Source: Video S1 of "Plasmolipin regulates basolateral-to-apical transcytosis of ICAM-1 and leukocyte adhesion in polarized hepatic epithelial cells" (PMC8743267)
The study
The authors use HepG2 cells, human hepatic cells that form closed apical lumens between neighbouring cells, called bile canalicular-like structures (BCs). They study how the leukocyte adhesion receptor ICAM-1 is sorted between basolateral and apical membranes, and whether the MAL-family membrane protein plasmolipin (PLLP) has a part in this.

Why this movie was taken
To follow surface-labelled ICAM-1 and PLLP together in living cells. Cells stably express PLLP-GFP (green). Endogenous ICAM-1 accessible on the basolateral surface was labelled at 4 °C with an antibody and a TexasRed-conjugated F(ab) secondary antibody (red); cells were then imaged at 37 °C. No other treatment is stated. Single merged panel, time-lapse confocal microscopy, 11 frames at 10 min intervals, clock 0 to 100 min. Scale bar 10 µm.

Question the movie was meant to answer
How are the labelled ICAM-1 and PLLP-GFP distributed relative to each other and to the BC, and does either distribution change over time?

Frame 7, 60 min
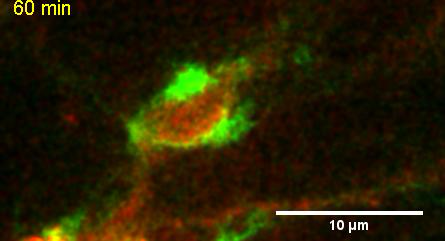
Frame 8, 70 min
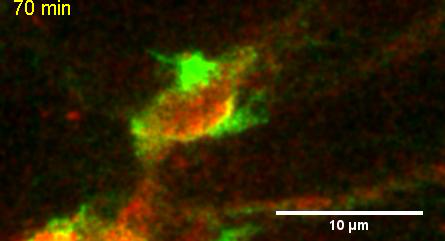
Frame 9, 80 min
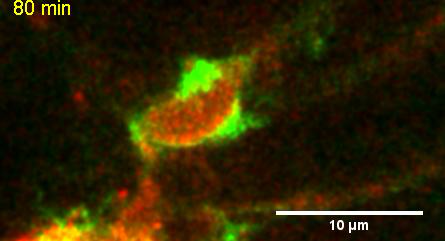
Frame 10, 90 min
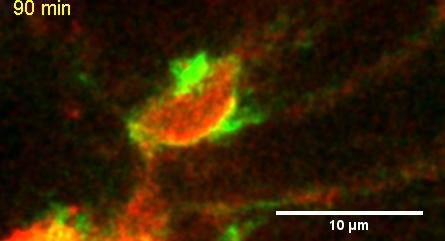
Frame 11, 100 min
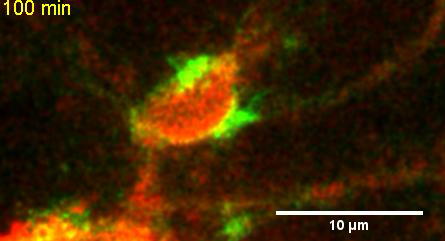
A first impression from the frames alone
A second region rich in both ICAM-1 and PLLP appears away from the BC and grows for 40 min. Seen: before 60 min this site carries mainly a labelled ICAM-1 line, with faint PLLP at 40 min. From 60 min it holds strong, coarse ICAM-1 and PLLP signal that widens and brightens until it runs out of the field. It ends at least as bright as the BC. Inference: a cohort labelled once in the cold should not grow at a basolateral site unless receptor gathers there. This could be a second apical lumen or nascent canaliculus filling in parallel, or an endosomal compartment where internalized ICAM-1 meets PLLP. Other borders sharpen at the same time, so membrane drifting into focus is a serious alternative. If it is real, the BC is not the only destination, and PLLP and ICAM-1 overlap more broadly here than at the BC.

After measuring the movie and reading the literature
Second canaliculus enters view as imaging plane changes
The bright patch that seems to appear late in this movie is most likely the edge of a second bile canaliculus lying at another depth in the same field, already present at the start in the companion movie and shown in the paper's figure, so it is not evidence of a new site forming.

The raw z-stacks are not available, so what follows about optical planes is inferred from the published movies, for one field.

In Video S1 a patch carrying both ICAM-1 and PLLP comes up at the lower left from 60 min. It is in the pixels: mean red rises from 62 at 50 min to 170 at 100 min, green from 33 to 94, with no matching rise in background. It ends about as bright as the canaliculus. Overlap is not simply broader there: more of the PLLP is ICAM-1 positive, but not more of the ICAM-1 is PLLP positive.

It is most likely not a new destination. Video S2 shows the same cells at the same scale. In 5 of 5 frames from 60 min the two movies match at one offset with correlations of 0.92-0.98. Even the speckle in dark cytoplasm matches: noise correlation is 0.58-0.80 in those five frames, 0.42-0.54 in the two at 40-50 min and 0.15-0.23 in the four at 0-30 min, the last being no better than mismatched times; shifted controls give about zero. The movies therefore show different image data early and largely the same data late. The patch and a second green cluster come into view together in that interval.

S2 shows what the patch belongs to: a round PLLP-lined lumen with a PLLP-rich cap, present at 0 min, next to an ICAM-1 border. Fig. 3e labels the two boxes top and bottom stack of one field.

Some results limit this. S1 itself shows no sharp step at 50-60 min, and S2 also brings the upper canaliculus into view with time. Slice choice, projection, refocusing and cells settling to one level cannot be told apart, nor can it be said which movie changed.

Real delivery to the lower canaliculus is seen, as the paper reports. In S2 the share of red area overlapping PLLP goes from 0 at 0 min to 0.61 at 30 min and 0.78 at 60 min, then falls to 0.49 as the red area grows; with a stricter threshold it is 0.33, 0.44 and 0.48. Summed red climbs to 30 min, dips at 60 and returns to about the same level, so net gathering from 60 to 100 min is neither shown nor excluded, given clipping. Whether the label is on the surface, in the lumen or in vesicles is untested; the paper's EM shows PLLP-positive vesicles with ICAM-1 at 90 min.

The reader rightly named a second lumen and focus as options: both probably apply. What remains is a caution that early and late S1 intensities may not come from one plane. Low interest.

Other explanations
1) New or nascent lumen at 60 min: about 3%. Against: S2 holds the round lumen at 0 min, and the authors' z projection at the start shows both BCs. 
2) Net ICAM-1 gathering at this BC during 60-100 min: about 30% as a contribution. For: red area >120 in S2 rises 1,775 to 2,436 px, area >80 2,800 to 6,198 px, and summed red from 455k to 533k over 60-100 min. Against: the sum was already 555-583k at 30-50 min. Clipping and unknown plane stop a decision.
3) Endosomal/subapical compartment where internalized ICAM-1 meets PLLP: about 50% as a component. For: ring-shaped PLLP structures at 80-100 min; double-gold vesicles at 90 min by EM in Fig. S4. Untested: no surface quench, so surface and internal label are not separated.
4) Physical drift, sinking or flattening of cells bringing both BCs to one level, with planes then chosen alike: about 10-15% as main cause. It fits the gradual change; it is still a focus change, not a new site.
5) Display gain: rejected, background has no matching rise.

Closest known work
PMC8743267 (opened; source): same field, same second BC, same ICAM-1/PLLP overlap. Left over: only the technical point that S1 and S2 show different data early and largely the same data late. PMC11006420 (opened, passages; same group): HepG2 BCs, PLLP as subapical marker, BC fusion by time-lapse; no labelled basolateral ICAM-1 with PLLP in the passages read. Other hits seen as abstracts only.

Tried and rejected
Gain change. First registration run returned nothing; redone. Unconstrained registration of frames 1-4 found no consistent offset (frame 4 did come near, 124, -102), so the late offset was fixed and tested with shift, codec-block and mismatched-time controls. A frame-to-frame jump test in S1 found no step. Background and noise level of S1 and S2 did not tell single slice from projection. Growth inside S1 not used as accumulation: site cropped, plane uncontrolled.

